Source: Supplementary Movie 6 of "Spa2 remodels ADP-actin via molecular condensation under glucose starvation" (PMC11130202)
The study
The authors remove glucose from living budding yeast, film actin cables and actin-binding proteins tagged with fluorescent proteins, and compare wild type with mutants in glucose use and respiration.

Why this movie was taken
It follows one GFP-tagged protein in three strains side by side after glucose removal: wild type (left), hxk2Δ, lacking the major glucose kinase (middle), and cbp2Δ, which is defective in respiration (right). White is GFP signal. Which protein is tagged is unsure: the supplementary list says Spa2-GFP, a scaffold protein of the polarisome (a cell polarity complex), but the labels in the frames say Abp140-3GFP, an actin-binding protein that marks actin cables. Cells were held on coated coverslips and imaged by spinning-disc confocal microscopy. The printed clock runs from 00:00 to 30:00 (0 to 30 min of starvation) over 7 frames. Scale bar 2 µm according to the supplementary list.

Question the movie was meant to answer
Does the distribution of the tagged protein change over 30 min without glucose, and does this differ between the three strains?

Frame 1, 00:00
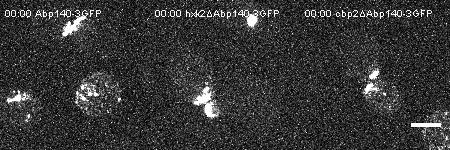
Budding yeast grow by directing secretion to one site. A cortical polarisome, scaffolded by Spa2, helps activate the formin Bni1, which assembles actin cables, and myosin V carries vesicles along these cables to the bud or, at division, to the neck. In other work, glucose withdrawal cuts yeast ATP about sevenfold within 30 s [PMC7618711] and spreads actin patches into the mother cell [PMC5349148]. The strains test which part of metabolism matters: Hxk2 phosphorylates glucose and supports glucose repression, whereas Cbp2 is needed to splice the mitochondrial cytochrome b transcript, so its loss should block respiration as a fallback.

At the start of the clock, most labelled cells are still polarised, with the tagged protein in dense clusters over a weak cell background. In hxk2Δ, a cluster at one end of a faint cell body adjoins a small crescent, probably a neck and the cap of a bud; a second compact hxk2Δ site lies apart. In cbp2Δ, two clusters face each other where two cell bodies meet, as expected on either side of a division neck. A round wild-type cell, with loosely gathered protein, and a cbp2Δ cell at the field edge, with patchy protein, are already less polarised.

This pattern identifies the tag as probably Spa2. In the paper's companion movies, Abp140-3GFP already marks strands across mother cells at time zero, whereas Spa2-GFP sits at bud tips and necks, as here. The Abp140 label in the frames was probably carried over in error.

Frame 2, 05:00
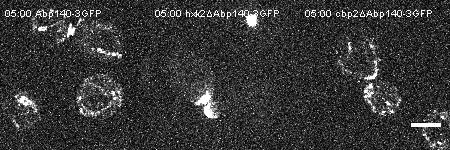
Wild-type and cbp2Δ cells have released much of their Spa2 from the polarity sites within five minutes, while hxk2Δ has barely responded. In the round wild-type cell, the one-sided protein has spread into patches around the cortex, with fainter strands inside. The upper wild-type pair keeps its neck-like cluster, but protein now also lies around both cells and in a beaded line across one of them, and the lower-left cell has gained an arc along its cortex. In cbp2Δ, the two clusters flanking the neck have spread around the cortex of two large joined cells, although arcs facing the junction stay enriched. The hxk2Δ sites stay compact.

The beaded line and strands are probably Spa2 that has moved onto actin cables. In the paper's companion movies, Spa2-GFP lines up along Abp140-marked strands within 80 s of energy stress while some stays at the bud tip and neck, so filaments do not argue for an Abp140 tag. A focus shift could also help reveal previously faint cells.

Falling ATP is the likely trigger. A companion ATP-sensor movie shifts within 2.5 min in wild type and cbp2Δ but hardly in hxk2Δ. In other work hxk2Δ holds ATP near 1 mM for at least 16 min after glucose withdrawal, yet depends little on respiration while growing on glucose [PMC7618711], so prior respiration is not an adequate explanation for its resistance. cbp2Δ's response suggests release does not need respiration, though few cells are shown.

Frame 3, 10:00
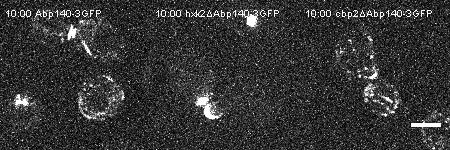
Two of the wild-type groups have begun to regather Spa2, while the round cell and cbp2Δ remain dispersed. In the upper pair, bright signal away from the neck has fallen by about a third since 05:00 and the neck-like cluster has strengthened. The lower-left cell has lost its cortical arc and is compact again. The round cell keeps its cortical ring, so wild-type cells differ in how long they stay dispersed.

Spa2 on filaments is still being rearranged. In the upper pair the beaded line has gone, and a short straight bar now runs inward near the neck. A bar also crosses the lower cbp2Δ cell, while both joined cells keep patchy cortical signal. These bars are probably bundled cables coated with Spa2. Normal cable turnover is fast, but starved cbp2Δ cells in the companion Abp140 movie keep thick bundles for many minutes, so I cannot tell whether the wild-type bar is a new bundle or the old one moved.

hxk2Δ stays polarised. The cap that already lined one side of its probable bud now reaches further along the far rim, with the other cluster still at the neck and no spread into the mother.

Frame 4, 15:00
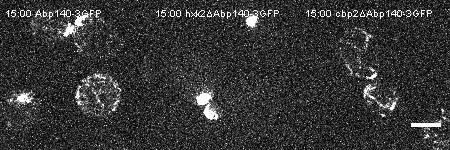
The upper wild-type pair keeps returning Spa2 to the junction while other cells stay dispersed. Its straight bar has shrunk to a faint short strand, and bright signal away from the neck-like cluster is down to about 40% of its level at 05:00. Much of what remains is a dense mass beside the cluster. This mass lies where the cluster already extended at 00:00, so a site that had dimmed has probably refilled, although focus may contribute. In other work Spa2 gathers at the division site shortly before ring contraction [PMC5895073], which would suit two polarised masses here. The lower-left cell stays compact, whereas the round cell keeps its cortical ring with strands inside, so cell-cycle stage may influence the response.

In cbp2Δ the bar has gone and the lower cell's cortical patches have given way to longer, bent strands along one side, with some enrichment still beside the junction. Spa2-coated filaments are therefore still being reorganised without respiration, perhaps by bundling, but the original clusters have not returned.

hxk2Δ remains polarised. The cap in its probable bud is more compact than at 10:00 and the neck-side cluster has broadened, without spread into the mother.

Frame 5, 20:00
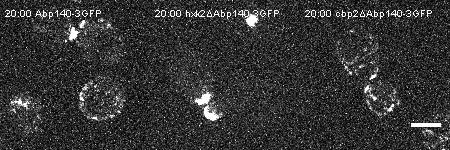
Spa2 loosens again in the lower-left wild-type cell, but the upper pair holds its recovery. In the lower-left cell the compact cluster has spread into dimmer patches over a wider area. In the upper pair the second mass has shrunk and a few patches appear along the right-hand cell's far cortex, yet the total bright signal away from the neck has not risen since 15:00. The neck-like cluster persists, so Spa2 is anchored there more firmly than elsewhere. The round cell keeps its ring, now more punctate and with less signal inside. Wild-type cells therefore still differ in state, and focus drift may contribute to the smaller changes.

In cbp2Δ, the lower cell's bent strands have broken up or been replaced by patches around most of its cortex, while short strands remain in the upper cell. Spa2 is probably still exchanging between filaments and cortex without a strong polarity cue, so the strands were not a stable end state.

hxk2Δ stays polarised: the neck-side cluster has narrowed and the bud cap again reaches along the far rim, but with no clear spread into the mother.

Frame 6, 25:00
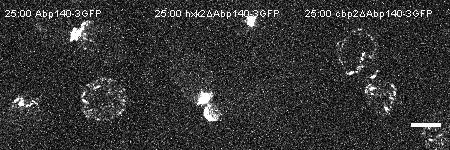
Spa2 in the lower-left and upper wild-type cells is again held mainly at one site, so the loosening at 20:00 was brief. In the upper pair, the neck-like cluster now continues into a streak along the adjacent edge of the right-hand cell, with short strands pointing inward, while its far cortical patches have faded. This could be cables coated with Spa2 running from the neck, or a change in focus. The lower-left cell's loose patches have narrowed to a short, irregular band. The round cell remains dispersed, with short bars near its cortical ring.

In cbp2Δ, the upper cell's strands have been replaced by fewer, thicker segments on the side facing its partner, and the lower cell keeps uneven cortical patches. Filaments are probably still bundling without respiration, but the cortical signal argues against full repolarisation, unlike the two recovering wild-type groups.

hxk2Δ stays polarised. Its probable bud now shows weaker signal inside the bright cap, which supports a small rounded bud, and no signal clearly enters the mother.

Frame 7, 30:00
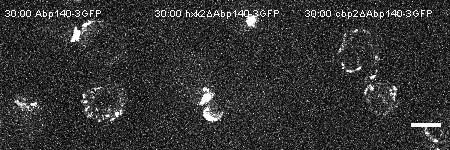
By 30 minutes the strains have separated: hxk2Δ never left its polarised state, much of wild type has returned towards it, and the joined cbp2Δ cells remain dispersed. In the upper wild-type pair, bright signal away from the dense neck-like cluster is now about 30% of its 05:00 level, and most of the rest is a streak curving along the right-hand cell's cortex. The lower-left cell keeps a short band. The round cell is the exception: its patchy cortical ring is no more lopsided than at 10:00 or 20:00, so it shows no clear regrouping. Fading may add to these falls, but the round cell still keeps about 65% of its bright signal.

In hxk2Δ, the cap again extends along the bud's far rim, consistent with polarisome lining a bud cortex. The neck-side cluster has stretched and gained a small spot, but the mother shows no clear cortical ring.

In cbp2Δ, the upper cell's thick segments have given way to curved cortical arcs, so bundling was not steadily progressing. Release of Spa2 therefore does not appear to require respiration, whereas its return may. The companion ATP-sensor movie fits this: the sensor shift largely reverses in wild type by 30 minutes but persists in cbp2Δ, and hxk2Δ shows only a slow drift. Cell-cycle stage may also contribute with so few cells.

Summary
Budding yeast polarise growth with a cortical polarisome, scaffolded by Spa2, that helps build actin cables from the bud and neck. The tag here is probably Spa2-GFP, as the supplementary list says, despite the Abp140 label: at 00:00 it marks polarity sites rather than cables. In companion movies Abp140-3GFP shows strands across mothers from the start, while Spa2-GFP moves from bud tip and neck onto cables under energy stress.

At 00:00 most labelled cells had compact clusters near a bud or neck; the round wild-type cell and an edge cbp2Δ cell were already looser. By 05:00 wild-type and cbp2Δ cells had spread Spa2 around the cortex and along strands. From 10:00 the upper wild-type pair regathered Spa2 near its neck, and the lower-left cell was mostly compact. The round wild-type cell and the cbp2Δ pair stayed dispersed to 30:00 while bars, strands and arcs kept rearranging. hxk2Δ kept its neck cluster and bud cap throughout.

Falling ATP probably releases Spa2. In the companion ATP-sensor movie, the sensor shifts and largely recovers in wild type, shifts and stays in cbp2Δ, and drifts only slowly in hxk2Δ. In other work hxk2Δ holds ATP near 1 mM after glucose withdrawal but depends little on respiration during growth on glucose [PMC7618711], so the cause of its protection is not simply prior respiration.

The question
Yes, the distribution changes, and the strains differ. Wild-type and cbp2Δ cells lose focal Spa2 by 05:00. In the upper wild-type pair, bright signal away from the neck then falls to about 40% of its 05:00 level by 15:00 and 30% by 30:00, whereas the cbp2Δ pair shows no comparable return to its neck. In hxk2Δ, Spa2 stays at the probable bud and neck at every time point. Loss of Cbp2 therefore permits release but may prevent recovery, and loss of Hxk2 is associated with resistance.

Wild type is mixed, since its round cell does not recover. Each strain shows only a few cells, and cell-cycle stages are not matched. Focus changes, some fading, saturation and five-minute sampling limit the comparison; no glucose-fed control is shown, and ATP was measured in other cells.

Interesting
Spa2 at the neck-like site of the upper wild-type pair persists while the round cell disperses. Septins or the division ring may anchor it, or cell-cycle stage may set sensitivity. Confidence is moderate for persistence and low for cause. Co-image a septin and Myo1 in staged cells, using z-stacks.

Two wild-type groups regather Spa2, but the cbp2Δ pair does not. Respiration may restore enough ATP to rebuild the polarisome. Confidence is moderate for the contrast in these cells and low for the cause. Image Spa2 with an ATP sensor in the same cells, and add a respiratory inhibitor after recovery begins.

Spa2-marked bars and strands form and disappear in cbp2Δ (10:00 to 25:00), as do a line and a bar in wild type. Spa2 may help bundle or protect cables while polarity is lost. Confidence is moderate for cable binding, from companion two-colour movies, and low for function. Co-image Abp140 in all three strains and compare spa2Δ cells.

